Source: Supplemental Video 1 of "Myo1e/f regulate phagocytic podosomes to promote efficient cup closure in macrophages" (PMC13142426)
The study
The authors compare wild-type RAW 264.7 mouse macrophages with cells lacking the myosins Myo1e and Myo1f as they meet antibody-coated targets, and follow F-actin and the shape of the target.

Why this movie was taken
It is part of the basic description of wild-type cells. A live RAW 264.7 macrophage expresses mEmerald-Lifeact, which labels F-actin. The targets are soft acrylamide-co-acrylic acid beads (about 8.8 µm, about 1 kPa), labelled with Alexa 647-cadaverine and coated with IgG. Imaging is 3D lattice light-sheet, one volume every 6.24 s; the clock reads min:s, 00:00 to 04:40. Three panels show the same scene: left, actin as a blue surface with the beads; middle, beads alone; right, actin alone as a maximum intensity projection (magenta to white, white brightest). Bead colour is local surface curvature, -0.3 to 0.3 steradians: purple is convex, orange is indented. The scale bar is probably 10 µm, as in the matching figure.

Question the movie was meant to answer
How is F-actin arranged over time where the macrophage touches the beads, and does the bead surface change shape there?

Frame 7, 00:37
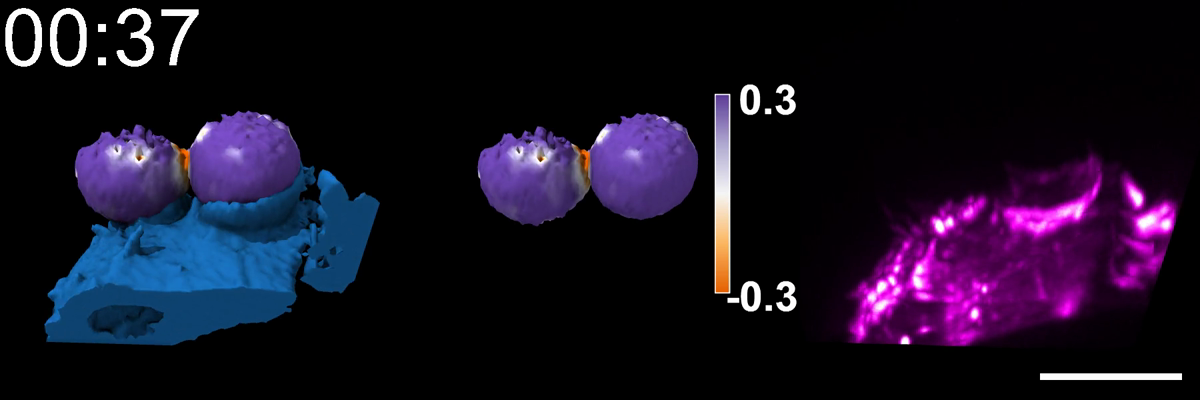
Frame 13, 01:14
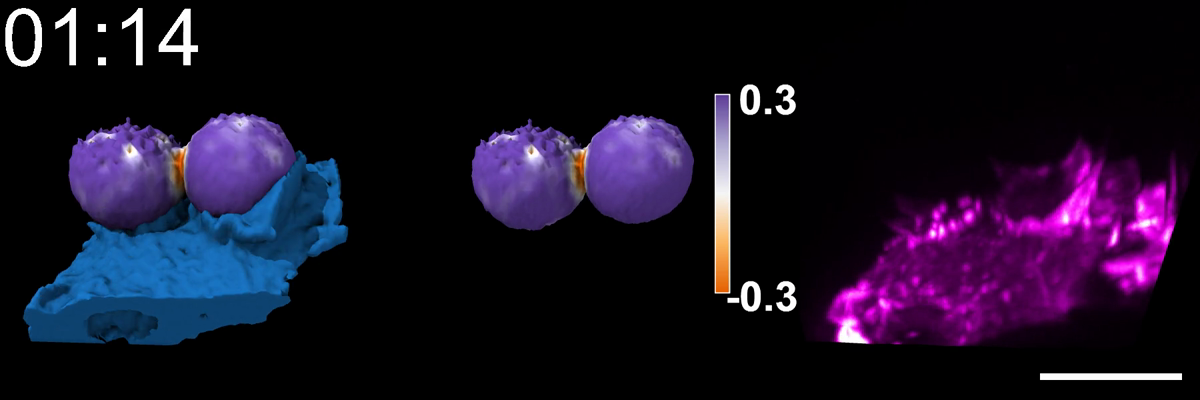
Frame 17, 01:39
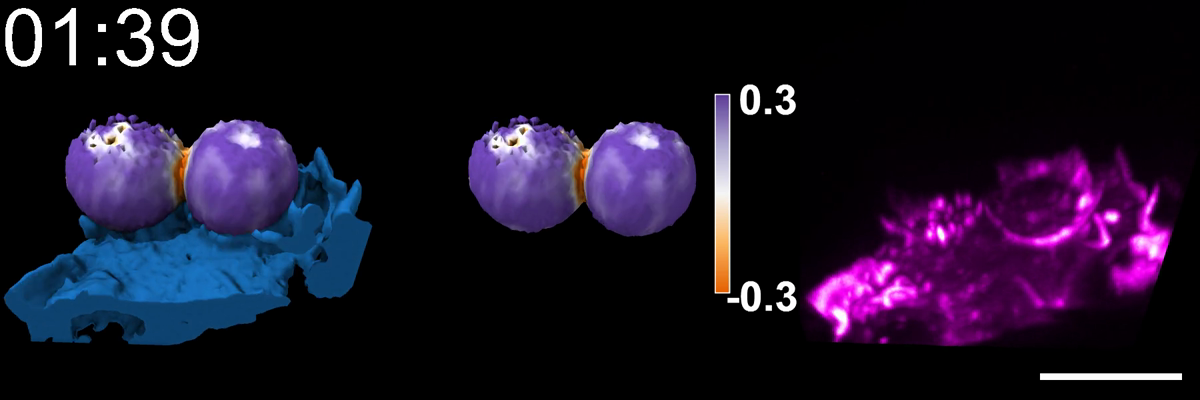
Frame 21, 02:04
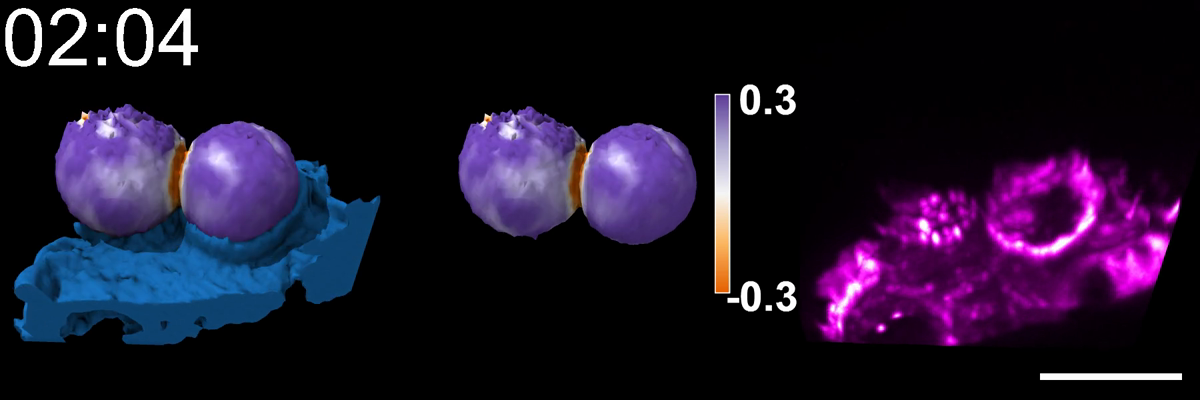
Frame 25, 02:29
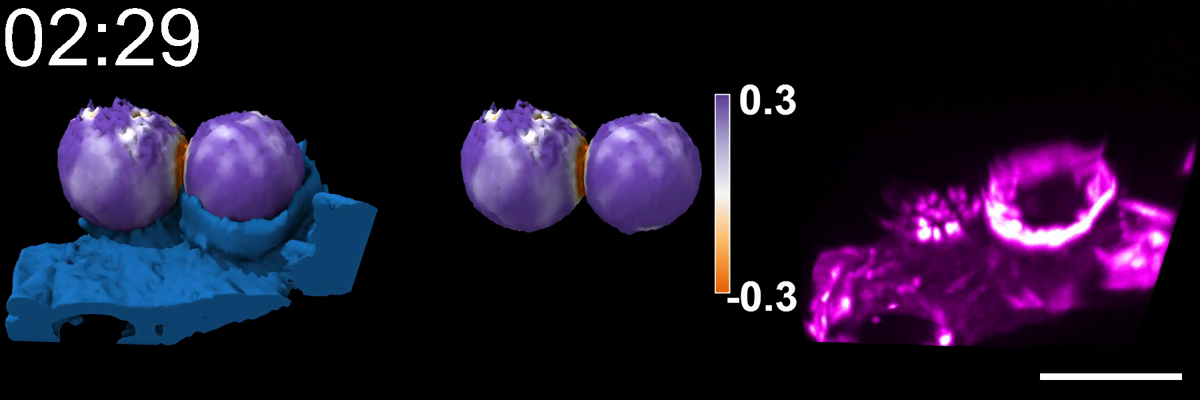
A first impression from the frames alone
A failed cup is followed by a successful second cup on the same bead, with a thin actin arc kept in between. Seen: a thick Lifeact band and near collar form by about 00:43, break up, and leave the near side of the bead bare by 01:27-01:33. A thin arc stays beneath the bead. From about 01:58 actin builds again, this time as a nearly complete ring that becomes a dense belt by 02:29. The first attempt was a one-sided crescent biased to the outer flank, whereas the second was ring-like before it gained height. Inference: the retained arc may mark receptor-engaged membrane that remembers the contact, and ring completeness may be the checkpoint that separates abortion from commitment. Alternatives are a ruffle that happened to touch the bead, or blockage by the neighbouring bead.

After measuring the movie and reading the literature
Half-built feeding cup falls, then regrows fully
In one movie a normal macrophage raises an actin-rich wall on one side of a soft bead, loses that wall within about half a minute while the far side keeps growing, then rebuilds it all the way round and swallows the bead.

Two tests that a strong claim would need could not be run: the contact gap between first fold and bead in the original volumes, and engulfed fraction with sphericity across all wild-type recordings. What follows is 1 event in movie 1 and 1 in movie 3.

In movie 1 the macrophage does not swallow its right-hand bead in one smooth advance. Within 45 seconds it raises an actin-rich fold along the near side and outer flank, hiding 17% of the bead. By 01:27 the near side is bare again (1%). From about 02:11 cover rises once more, reaches 25% by 03:13 and goes on to complete engulfment. The result survives changes of threshold and disc size, agrees with the actin projection, and is absent from the neighbouring bead. The beads shift in view mainly after the fold has gone.

The words "failed cup" need softening. While the near fold falls, the far wall grows from 19 to 76 display units between frames 8 and 19, the mean round the base dips only about 14%, and a thin arc beneath the bead persists. One side of an attached cup collapses, as a lamellar ruffle does. The ring is then complete at frame 22, before the near rim has gained much height.

The first reader proposed ring completeness as the checkpoint for commitment. Wild-type movie 3 speaks against sufficiency. Its ring is complete at the start and at 01:52, the bead is lifted about 1.9 µm, and the ring is almost lost by 03:07 before rebuilding and succeeding; the neighbouring bead stays still. By eye, movies 2 and 4 also show rings that constrict and release. Necessity is untested. Memory in the thin arc is untested, since only Lifeact was imaged.

The paper shows this movie as typical progression. Fig 3 skips the interval between the two builds, and the text says premature ring, recession and reattempt were not observed in wild type. Movie 1 is not an exception, having no first ring. Movie 3 may be one; Fig S2 pictures its dim interval without comment. Against that, it is one event that begins with the ring in place, shows only mild bead deformation by eye, and has inconsistent legends.

Retraction and reappearance of engulfing ruffles in Fc-receptor uptake is in print (PMC7948798), as are failures of RAW cells on soft beads (PMC8585483). This is a new case of a known behaviour, useful mainly as a caution about the wild-type baseline.

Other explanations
1. A ruffle that merely brushed the bead (about 15%). For: the sheet joins ruffling at the right and folds outward at f11-f14. Against: its base band follows the bead outline (peak at 0.96-1.08 r). The deciding test, contact gap in the original volumes, could not be run.
2. Blockage by the neighbouring bead (about 7%). Against: the second ring is complete at f22-f25 while the beads still touch.
3. Bead motion, viewpoint or rendering artefact (about 8%). Against: timing of bead motion, threshold test, agreement of the raw projection. For: only one viewpoint; the pair does move toward the viewer.
4. Ring completeness as checkpoint (first reader). Sufficiency is contradicted by movie 3; necessity untested.
5. Premature constriction and slip, as the paper describes for the knockout. Not movie 1, where no indentation is seen; possible for the first episode in movie 3, but bead sphericity was not measured there.

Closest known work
PMC7948798 (passages opened), the nearest: live 3D imaging of mouse resident peritoneal macrophages; states that extended ruffles could retract and reappear during both Fc-receptor and CR3 phagocytosis, even with particles almost completely enclosed. Same: retract and retry in Fc-receptor uptake. Differs: red cells as targets. Left as new: only the description of actin round a soft bead in RAW cells, with the far wall growing while the near wall falls.
PMC8585483 (passages opened): RAW cells, 1.4 kPa beads, Lifeact light-sheet; failed uptake, attempted partial eating (about 14%) and popping (about 24%). Same system and failures without Myo1e/f loss; differs in strong target deformation.
PMC13142426 (source): repeated attempts reported for the knockout only.
PMC6425032 (Myo1e/f and adhesion turnover): abstract opening only, not opened.

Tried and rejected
Bead motion, bleaching, repeated frames or colour threshold as the cause of collar loss: rejected. Neighbouring bead as block: unlikely on timing. Ring completeness as sufficient checkpoint: rejected by movie 3 (1 event). Total collapse of the first cup: rejected, the far wall grows and the mean dips only about 14%. Whole-field drift in movie 3: rejected, the front-left bead's bottom edge stays at 268-273 pixels while the right bead's goes 234, 214, 232. Movie 3 was sampled on a fixed ellipse, which bead motion could affect, but a bright-pixel count that does not use the ellipse also falls to 0. The width measure for ring narrowing is noisy (26.5, 22-26, 17.6 pixels).

